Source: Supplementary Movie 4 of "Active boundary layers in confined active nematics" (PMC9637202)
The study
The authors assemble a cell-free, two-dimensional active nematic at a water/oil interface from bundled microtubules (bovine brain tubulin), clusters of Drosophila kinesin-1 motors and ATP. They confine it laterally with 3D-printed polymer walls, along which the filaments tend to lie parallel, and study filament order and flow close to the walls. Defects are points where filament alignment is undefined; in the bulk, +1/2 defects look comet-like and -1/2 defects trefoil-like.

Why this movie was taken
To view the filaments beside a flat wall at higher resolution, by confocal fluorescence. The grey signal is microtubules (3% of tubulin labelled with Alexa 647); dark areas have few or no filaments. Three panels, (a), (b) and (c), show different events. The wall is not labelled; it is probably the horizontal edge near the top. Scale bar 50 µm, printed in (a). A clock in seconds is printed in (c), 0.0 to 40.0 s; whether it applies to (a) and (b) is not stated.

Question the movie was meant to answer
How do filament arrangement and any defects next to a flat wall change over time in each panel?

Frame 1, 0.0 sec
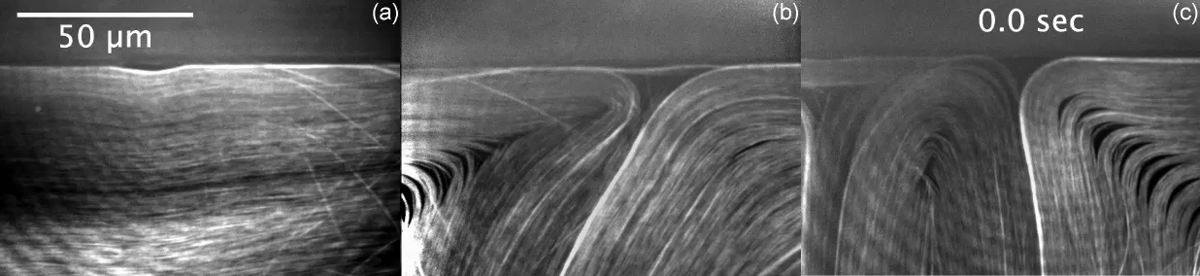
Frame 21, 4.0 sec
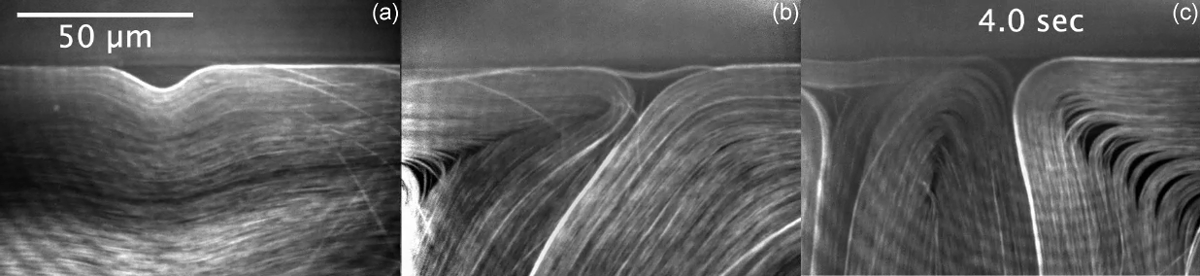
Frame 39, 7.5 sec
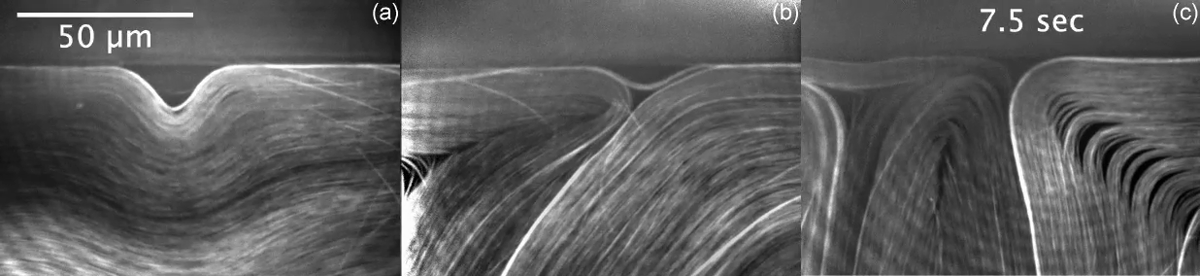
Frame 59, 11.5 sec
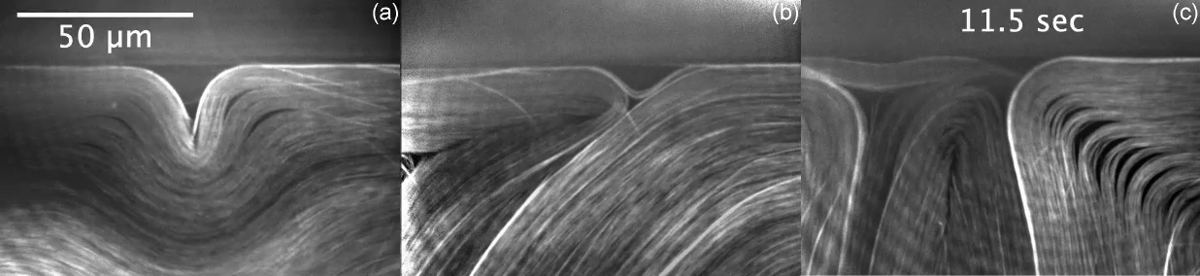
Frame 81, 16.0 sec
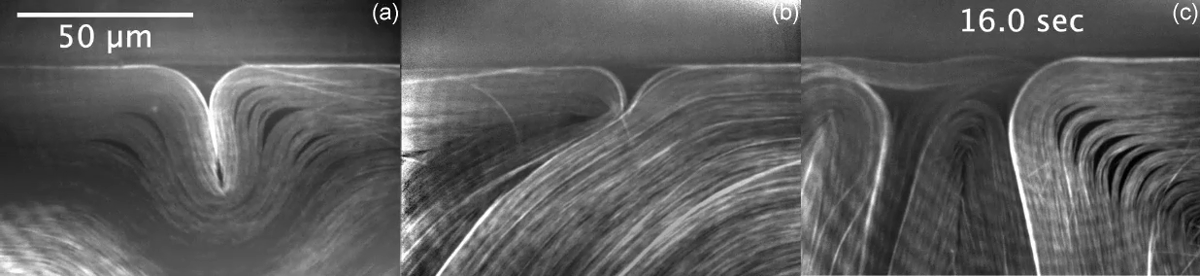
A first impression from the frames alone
Bend opens regularly spaced rows of crescent cracks, and the row in (c) leads to a +1/2 core. Seen: the dark gaps are not random. They form ordered rows of similar crescents stacked along the line of strongest bending, in all three panels. In (c) the row starts with about ten crescents, then becomes fewer, broader gaps nested around a +1/2-like core that appears at the field's right edge. Those in (b) close or leave within about 12 s. Inference: the sheet may relieve bend by periodic delamination with a preferred spacing, perhaps set by bundle thickness and cohesion. The crack line may mark the axis ahead of a forming or arriving core.

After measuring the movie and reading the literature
Bent filament sheets open rows of gaps
In three of three filmed events, sharply bent sheets of motor-driven microtubules beside a wall show a file of crescent gaps, a feature the authors already describe as "crimps"; that bending causes them, and that their spacing is special, are not tested by the movie.

What is untested comes first. Nothing in this movie varies stiffness, cohesion or activity, and there is no z-stack, so the cause of the gaps, a mechanism for their spacing, and whether they are truly empty remain inference.

What is seen is clear. In three of three panels, crescent-shaped dark gaps stand in single file along a sharp bend in the filament sheet. In (c) there are 7-10 of them over the first 18 s, each about 12-16 µm long and 2-4 µm at the widest, with centres 6.2 µm apart on average. In (a) they are absent at frame 30 and present by frames 50-60 as the fold sharpens. In Supplementary Movie 2 a chain of such gaps lies beside the wall defect in ten of ten frames viewed, ragged in one.

They sit on the bend. In (c), gaps fill at most 0.3% of the least-bent quarter and about 30% of the most-bent tenth; in (a), the association beats shifted masks in five of five frames. Some measurements went the other way. In (c) the shifted-mask test was not clearly passed in any of five frames, because the row is one long object. Splay was raised at gaps in some frames. A first bend map showed almost no correlation, and gap area in (a) slipped late while bend still rose slightly. Panel (b) was not measured.

A preferred spacing is not shown. The one measured row is more even than random points, but no more than gaps that cannot overlap; autocorrelation is weak, and in Movie 2 gaps become larger and farther apart along a row. The link to a +1/2 core is one event of three. The row in (c) points near where a core is later seen, then misses it at frames 119 and 136, while rows in (a) and Movie 2 flank a fold or a wall defect. Following bend is enough to explain this.

The source paper already reports the feature. It says stiff filaments cannot accommodate the curvature, so voids appear as 'crimps' beside the wall defect, and marks the rows in Fig. 2a. Its peer review file describes dark regions piled up along the bending axis, uses the still of this event from Supplementary Fig. 4, and states that the filaments are not broken. A separate study of the same kind of material places the pushing-apart of microtubules at high curvature.

What remains new is a rough spacing from one row, so interest is low.

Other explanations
1. A preferred spacing set by bundle thickness and cohesion. For: 6.2 µm, CV 0.26, in 1 row. Against: an exclusion distance covers that CV; autocorrelation is weak; in Movie 2 gaps grow along a row (frame 601 lower row: 41, 63, 40, 154, 680 px²; spacings about 14, 13, 12, 28 px). About 0.15.
2. The row marks the axis of a forming or arriving core. For: 1 event, (c). Against: the line misses at frames 119 and 136; the core enters at the field edge, so its earlier path is unseen; in (a) rows lie on both shoulders of the fold, and in Movie 2 they flank the wall defect. A bend ridge ahead of a comet-shaped core is plain geometry. Predictive reading about 0.1.
3. True fracture of filaments. The authors say filaments in the row of Supplementary Fig. 4a (the event of panel c) are not broken. About 0.05.
4. Out-of-focus bending or display contrast. Contrast is processed and no z-stack exists, so this cannot be excluded; the rows also appear in Movie 2. About 0.1 as main cause.

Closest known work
Nearest: PMC9637202 (the source, opened): same movie, same feature, same proposed cause. Left as new: only a rough spacing and size from one row. PMC10321743 (opened; kinesin-microtubule nematic at an oil-water interface): regions devoid of microtubules, positive flow divergence only at high curvature, elastic effects pushing microtubules apart; the passages read do not describe ordered rows or a spacing. PMC9719553 (abstract opening only): single-microtubule breaking rises with curvature, a different process. Other searches gave nothing closer, and returned few active-nematic papers, so the literature check is thin.

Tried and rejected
First bend map: near-zero correlations, with edge artefacts visible; repeated with heavier smoothing and an interior polygon. That choice was made after seeing the first result. A spacing script returned nothing and was rerun. Gap area in (a) before frame 45 is fibre texture. The Movie 2 blob count (9-32 per sampled frame) does not separate rows from other dark bands and is not used. Movie 2 spacing is in pixels only; the scale was not calibrated. Spacing and bend in (b) were not measured: the left edge is saturated and the row leaves the field.

